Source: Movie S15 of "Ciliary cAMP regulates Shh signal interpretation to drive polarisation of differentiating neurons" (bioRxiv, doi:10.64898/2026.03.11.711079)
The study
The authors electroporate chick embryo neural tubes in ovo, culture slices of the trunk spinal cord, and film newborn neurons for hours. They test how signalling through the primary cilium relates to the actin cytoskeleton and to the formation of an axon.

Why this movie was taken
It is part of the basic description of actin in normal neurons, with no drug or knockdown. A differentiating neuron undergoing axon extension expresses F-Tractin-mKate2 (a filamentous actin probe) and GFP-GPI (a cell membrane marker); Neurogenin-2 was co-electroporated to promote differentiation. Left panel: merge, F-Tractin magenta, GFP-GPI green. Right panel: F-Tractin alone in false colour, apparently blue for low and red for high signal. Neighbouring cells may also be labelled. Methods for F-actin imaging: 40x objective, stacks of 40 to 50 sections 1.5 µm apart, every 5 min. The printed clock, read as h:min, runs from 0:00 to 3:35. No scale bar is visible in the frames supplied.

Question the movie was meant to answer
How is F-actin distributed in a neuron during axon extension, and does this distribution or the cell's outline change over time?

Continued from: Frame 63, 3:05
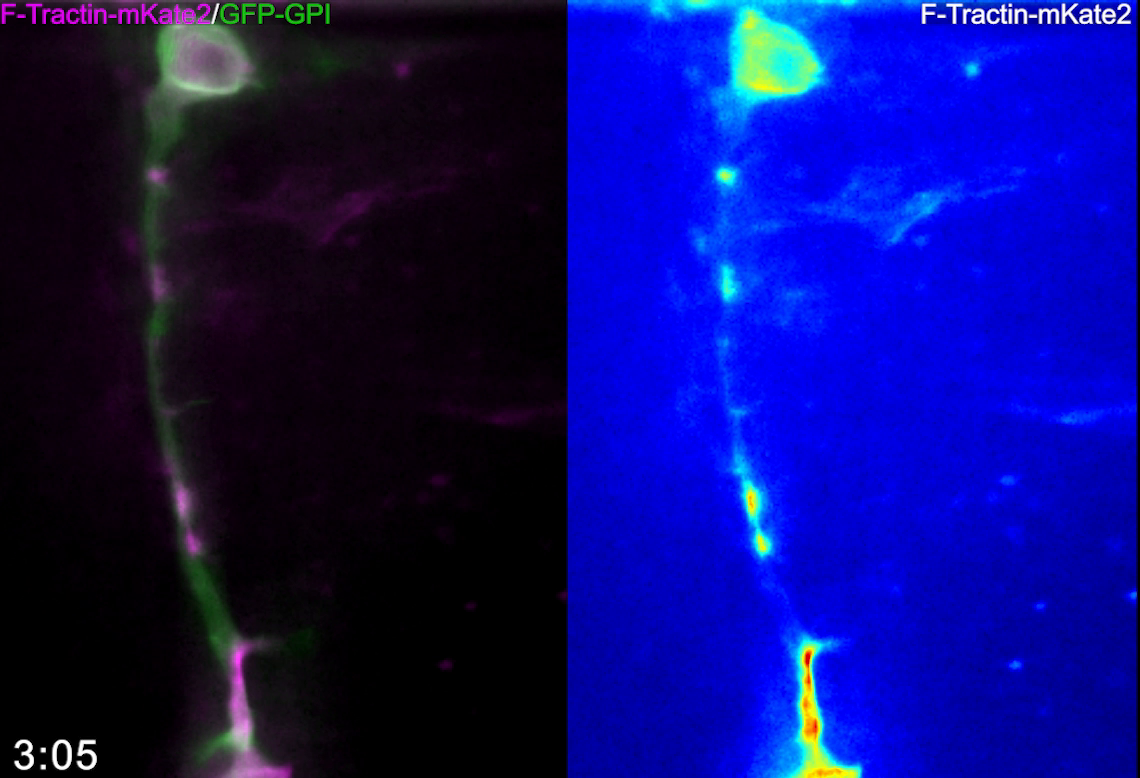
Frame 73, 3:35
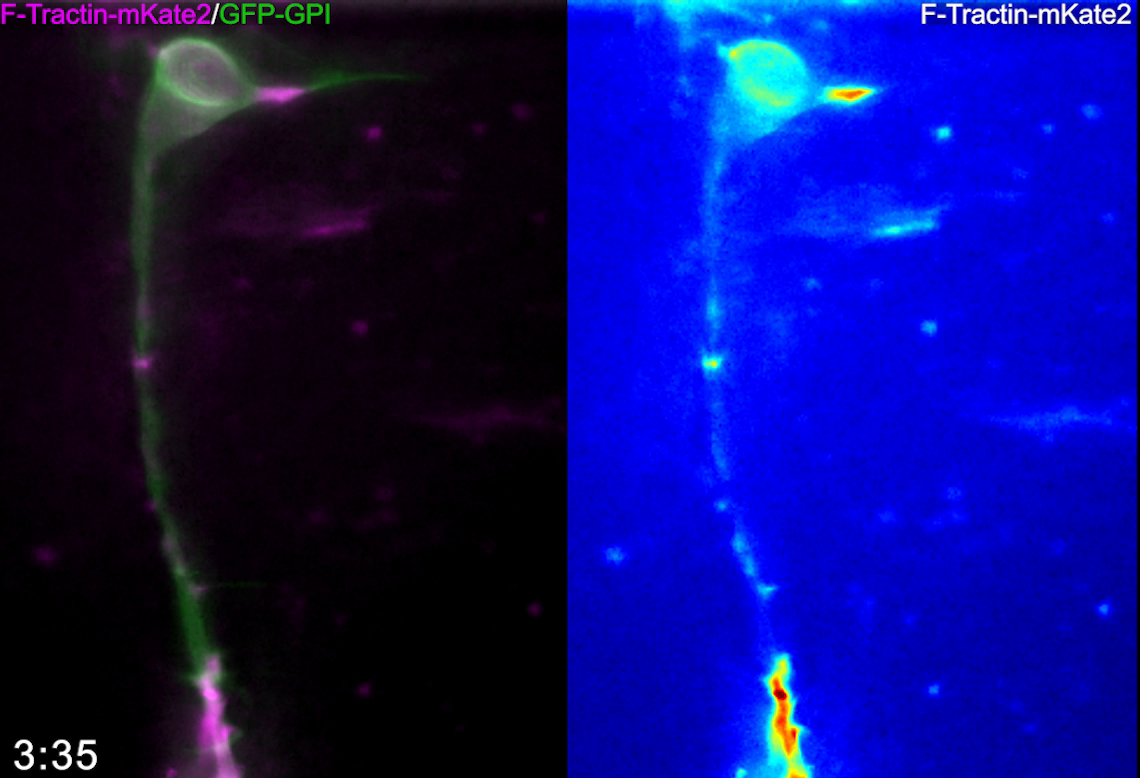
The neuron now concentrates F-actin at a second site on its soma, away from the axon. The soma draws out a point there by 3:20, and an intense F-Tractin focus fills it at 3:25. By 3:35 the focus has moved outward along a slender, GPI-rich process roughly perpendicular to the axon. Traces of membrane there at 3:05 suggest an existing thin process may be reactivated, or come into better view. A remnant of the apical process, which newborn chick spinal neurons withdraw before extending an axon (PMC7252506), is possible, but its identity is unknown. Actin assembly or an outward-moving wave could be responsible. Meanwhile the axon's base broadens into a cone and somal F-Tractin weakens, perhaps reflecting cortical remodelling or a change in depth.

The upper proximal focus is lost by 3:20; the lower one bears a spike at 3:15, fades, and flares again near the same place at 3:25. The paired distal patches become one, which shifts a little forward, then disappears by 3:25 without reaching the neck; other foci form by 3:35. This supports local turnover.

At the neck, the long-lived sprout is lost by 3:25. The actin strand breaks up and re-forms as a thicker, jagged strip. A body beside it from 3:15 is F-Tractin-rich but GPI-poor, so it is more likely part of the neighbour than a protrusion of this axon. Further lengthening is unproven.

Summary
The neuron extends its axon through a growth cone that repeatedly rebuilds its actin and outline. F-actin is concentrated in the growth cone's neck or centre, while GPI-rich fingers spread around it with little detectable F-Tractin. Between 0:00 and 0:25 a long side arm grows and collapses, and protrusion shifts toward the axon's path. From 0:25 to 1:40 the axon lengthens by about a sixth, nearly one soma width from its base to the growth-cone hotspot, while the base ends close to where it began. The actin hotspot stretches, divides, fuses and moves ahead as former neck becomes shaft, probably as microtubules consolidate it.

The shaft also forms short-lived F-actin foci, often with spikes or small fans, but none becomes an established branch. One focus steps toward the growth cone at 1:15-1:35, stalls, and splits by 1:50; part of that activity shifts farther forward by 2:05. The cone meets the neighbour briefly at 1:15-1:25. From 2:10 it forks and probably spreads over that cell, then largely leaves view, leaving an F-actin-rich strand that is jagged by 3:35. Actin flares at the axon's base between 0:30 and 2:25, then at a second somal process from 3:25.

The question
The movie answers partly. F-actin is uneven: strongest in the growth cone's neck or centre, intermittently strong at the axon's base, and patchy along the shaft (0:00, 0:25, 1:40). Its distribution and the cell's outline both change between five-minute frames: the terminal changes from long-armed to many-fingered to two-lobed, shaft sites sprout and withdraw, and by 3:35 actin marks another somal process. Protrusions often have F-actin at their roots, but association does not show that actin causes them. This is one neuron, without a scale bar; the tip is unclear by 2:35, and F-Tractin cannot distinguish assembly from transport or contraction.

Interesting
1. The axon's base flares with F-actin repeatedly (0:30-2:25), roughly every 10-15 minutes, then a focus moves out along a second somal process (3:25-3:35). In cultured hippocampal neurons actin waves recur at an interval that scales with neurite width near the soma (PMC5372798), so material may build up at an exit site before release. The soma may then shift activity between sites. The flares are clear, though coarsely sampled; release and a switch are guesses. Faster, longer imaging with myosin and microtubule reporters, plus local actin perturbation, could test it.

2. Shaft foci sometimes advance in regular steps (1:15-1:35), but others fade and reappear in place (3:05-3:35). This could combine brief waves with local nucleation. I am moderately confident of both patterns, less that the moving focus is one travelling structure. Imaging every few seconds with photoactivatable actin, and inhibiting Arp2/3 or formins, could separate them.

3. In one sprout near the growth cone, F-actin passes from root to terminal knob (2:15-2:35), then root actin returns by 2:40, yet the sprout is lost by 3:25. Actin alone may not stabilise a branch, perhaps because microtubules fail to enter. The sequence is fairly clear; the cause is speculative. Imaging EB3 comets with F-Tractin could test whether microtubule entry predicts survival.

